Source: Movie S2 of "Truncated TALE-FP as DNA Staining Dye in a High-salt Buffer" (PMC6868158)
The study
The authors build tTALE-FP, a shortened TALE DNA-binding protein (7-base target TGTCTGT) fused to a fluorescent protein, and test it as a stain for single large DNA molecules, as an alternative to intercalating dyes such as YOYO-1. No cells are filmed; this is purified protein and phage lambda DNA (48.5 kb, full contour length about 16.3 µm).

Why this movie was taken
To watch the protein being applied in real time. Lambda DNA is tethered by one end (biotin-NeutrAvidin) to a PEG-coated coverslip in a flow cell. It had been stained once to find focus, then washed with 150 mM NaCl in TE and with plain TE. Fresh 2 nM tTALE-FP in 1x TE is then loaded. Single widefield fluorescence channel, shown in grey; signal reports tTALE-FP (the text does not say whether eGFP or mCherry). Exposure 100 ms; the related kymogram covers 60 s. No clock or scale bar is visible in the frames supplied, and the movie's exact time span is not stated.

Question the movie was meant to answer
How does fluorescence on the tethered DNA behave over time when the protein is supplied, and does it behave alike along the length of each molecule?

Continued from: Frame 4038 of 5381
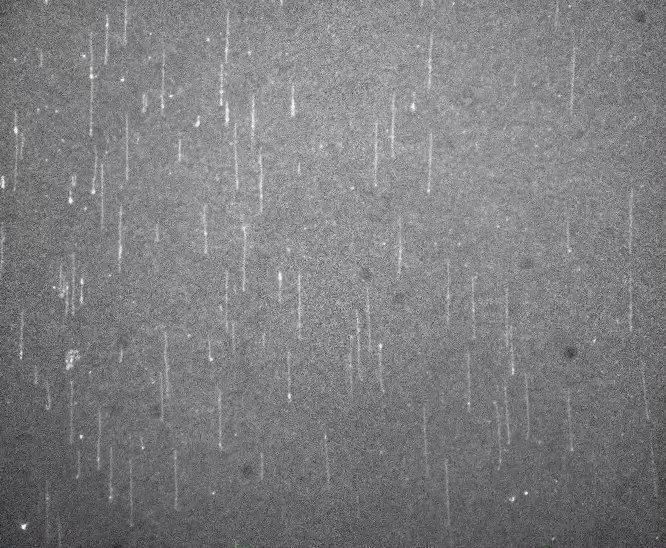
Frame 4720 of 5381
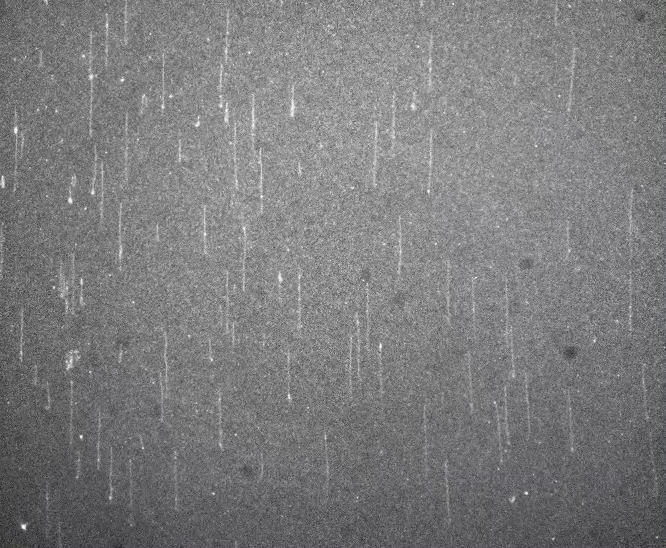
The tTALE-FP stain on the DNA has passed its maximum and now slips back slightly: over these 682 frames, roughly 7 to 8 s, strands lose about a tenth of their visible signal while keeping their positions and lengths. The bead partway along one strand and the dim gap in the long far-edge line persist. Loading is finished, so arrival no longer outpaces loss. The earlier rise, half complete after about 20 s, would need near 10^7 per molar per second at 2 nM, at the fast end for protein binding, unless release also speeds the approach to balance or the supply was still building up.

The strands become slightly broader, and the fixed clump weakens too, so small focus changes explain part of the fading. Several bright puncta hold or brighten, however, so some loss special to the DNA is plausible: bleaching of bound copies or net release. One downstream-end bead near the clump fades while its strand stays, perhaps through local protein loss or uncoiling of the free end, and on a mid-field strand a brighter stretch builds just downstream of its main bead, so local patterns can still change.

The tilted strand on the far upstream side straightens and leans again around a nearly fixed upstream end, so it still appears tethered there and mobile.

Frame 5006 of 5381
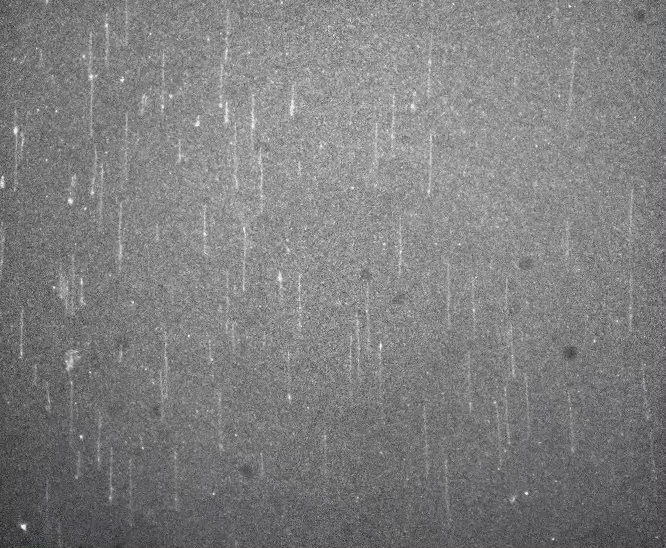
The DNA keeps most of its tTALE-FP over 286 frames, roughly 3 s, with a slight further loss of visible stain. Nearly all molecules keep their positions and lengths, and beads partway along one strand and at the ends of others persist. Many lines become slightly fainter, broader and grainier while the background looks a little brighter, so mild defocus and lower contrast explain much of this. Slow bleaching could add to it if bound protein exchanges too slowly to replace it.

The fading is clearest toward the downstream ends of several molecules, including the tilted upstream strand, whose anchored half stays readable. Low tension lets a free end wander most, sideways and out of focus, which would spread its signal during an exposure. Local protein release would look similar.

One downstream molecule changes more sharply: within about a second its lower half dims and stays dim, while the bright bead near its anchor remains. A faint line still reaches much of its former length, so the DNA has not obviously broken; net release, or a tail lifted out of focus, could explain it.

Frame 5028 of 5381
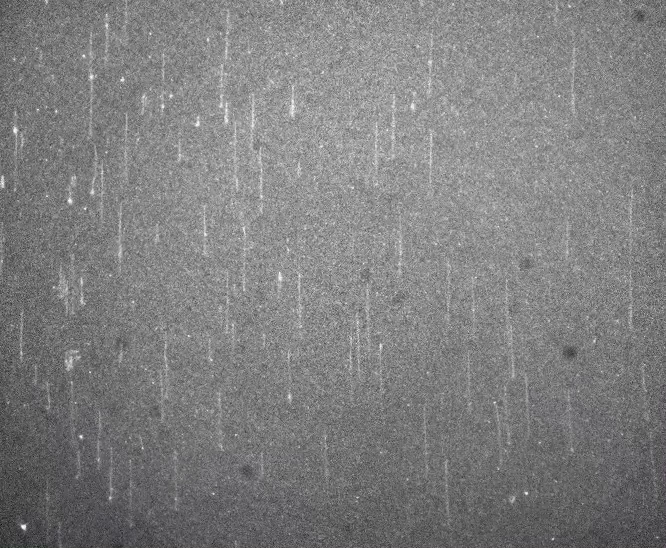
The DNA keeps its tTALE-FP coat over these 22 frames, two or three camera images lasting a few tenths of a second, and one ambiguous loss from the last note now looks like motion rather than unbinding. The tilted upstream strand, whose downstream half had faded, reads again as a nearly straight line of ordinary length. At 2 nM, enough fresh protein could hardly land in that time to rebuild that half, given that the original loading took some tens of seconds. More probably the same bound protein came back into focus as drag realigned the loose end, though noise adds to the difference.

Early on, another broad glow lies along the flow axis over part of the field and is soon gone, probably an aggregate smeared by flow well above the surface. The molecules beneath it keep their positions and lengths and gain no lasting stain, so such passing material still does not visibly load them. A few end beads look weaker. On one full-length strand nearer the middle the drop at the downstream tip stands out while the line itself stays, which could be a folded tip opening or a cluster of protein leaving; most of the others are within flicker.

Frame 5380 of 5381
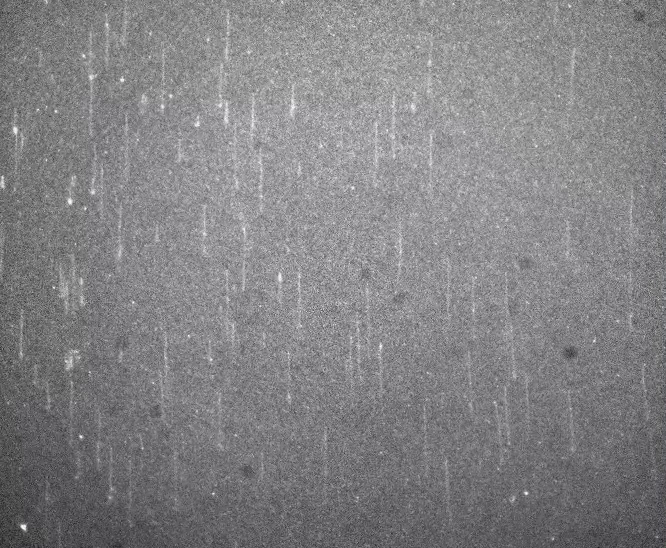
The DNA ends the movie still coated with tTALE-FP, with no clear net gain or loss over these 352 frames, roughly 4 s, although its stain is somewhat below the maximum reached earlier. Molecules keep their positions, lengths and main bright stretches. Some downstream halves soften as the background brightens slightly, which suggests contrast or focus rather than release. The downstream-end bead near mid-field that was failing is now lost and stays lost while its strand remains, so bleaching, protein loss or opening of a folded tip is likelier there than flicker.

Since about frame 3300 the coat has been held for some 20 to 25 s under illumination, with a slow decline of the order of a tenth to a fifth. Fresh protein may partly replace bleached copies, but bright surface puncta also last, so weak bleaching with slow exchange would look similar.

Overall, 2 nM protein loads gradually over roughly half a minute, levels off, then fades slightly, and the coat remains uneven. Near-continuous lines argue for binding well beyond the few exact TGTCTGT sites. Bead positions do not match between molecules, and some beads move, appear or vanish, so folds near free ends or aggregates fit better than fixed sites; without a salt wash here, weak sequence preference cannot be excluded.

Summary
TTALE-FP reads DNA through its major groove, and flow holds end-tethered lambda molecules straight while the protein binds from solution. Each camera image is held for about ten frames of the file, so at 100 ms exposure the movie covers about a minute, matching the 60 s kymogram; times below assume 60 s. At the start most molecules were coils at their anchors. Near frame 100 (1 s) flow pulled them out together, diluting their residual stain along faint lines. Net loading was probable by frame 430 (5 s) and clear by 1090 (12 s). Defocus hid the coat around 1255. By 1981 (22 s) most strands were visible, partly through better focus. Loading continued steadily, upstream and downstream alike, until about 3150 to 3300 (35 s), then held to about 4100. Afterwards strands lost roughly a tenth to a fifth of their signal; bleaching, net release and slight defocus may all contribute. Strands kept their lengths, while free tips moved about anchored upstream ends. Near-continuous coats imply binding beyond the few exact TGTCTGT sites. In other TALEs the N-terminal region gives non-specific, electrostatic binding whose lifetime falls as salt rises (PMC4458887), which fits strong coating in low-salt TE.

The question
Over time, DNA fluorescence rises for about half a minute, levels off and then sags slightly: compare frames 150, 1981, 3700 and 5380. Total signal per strand more than doubles after stretching, which focus alone would not give, but focus changes prevent a reliable rate and a plateau does not show whether bound protein exchanges. Along the length, upstream, middle and downstream thirds fill together, and averaged over full-length molecules the coat is roughly even. Single molecules are not even: each keeps its own largely stable pattern of bright and dim stretches, with beads at some downstream ends, partway along others, and rarely upstream. These patterns do not match between molecules, in either orientation, so the movie gives no evidence of sequence preference in TE. A later study reports A/T-selective tTALE-FP patterns on lambda DNA as salt is added (PMC9412447), so selectivity may need salt.

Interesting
First, strands keep constant length, within about 1 to 2%, as the coat thickens. tTALE-FP therefore seems to bind without stretching or compacting DNA, unlike intercalators. Measuring extension at fixed flow across protein concentrations, beside YOYO-1, would test it.

Second, some beads are not fixed. One moved about a tenth of the strand length to the tip near frame 3900, and others appeared, vanished or returned (about 2400, 3150, 5030). Folded or coiled free ends, surface contacts or aggregates fit better than binding sites; I am moderately sure. Changing or reversing flow, or staining the DNA with YOYO-1 afterwards, would separate DNA folds from extra protein.

Third, the stain declines late although protein is still supplied, and some surface puncta hold or brighten. Bleaching faster than exchange, net release, or a focus shift away from the DNA could each do this, so confidence is low. Varying light dose with and without free protein would separate them. The many small puncta that fade while DNA brightens, and recover later, are better explained by focus than by loss of stuck protein.

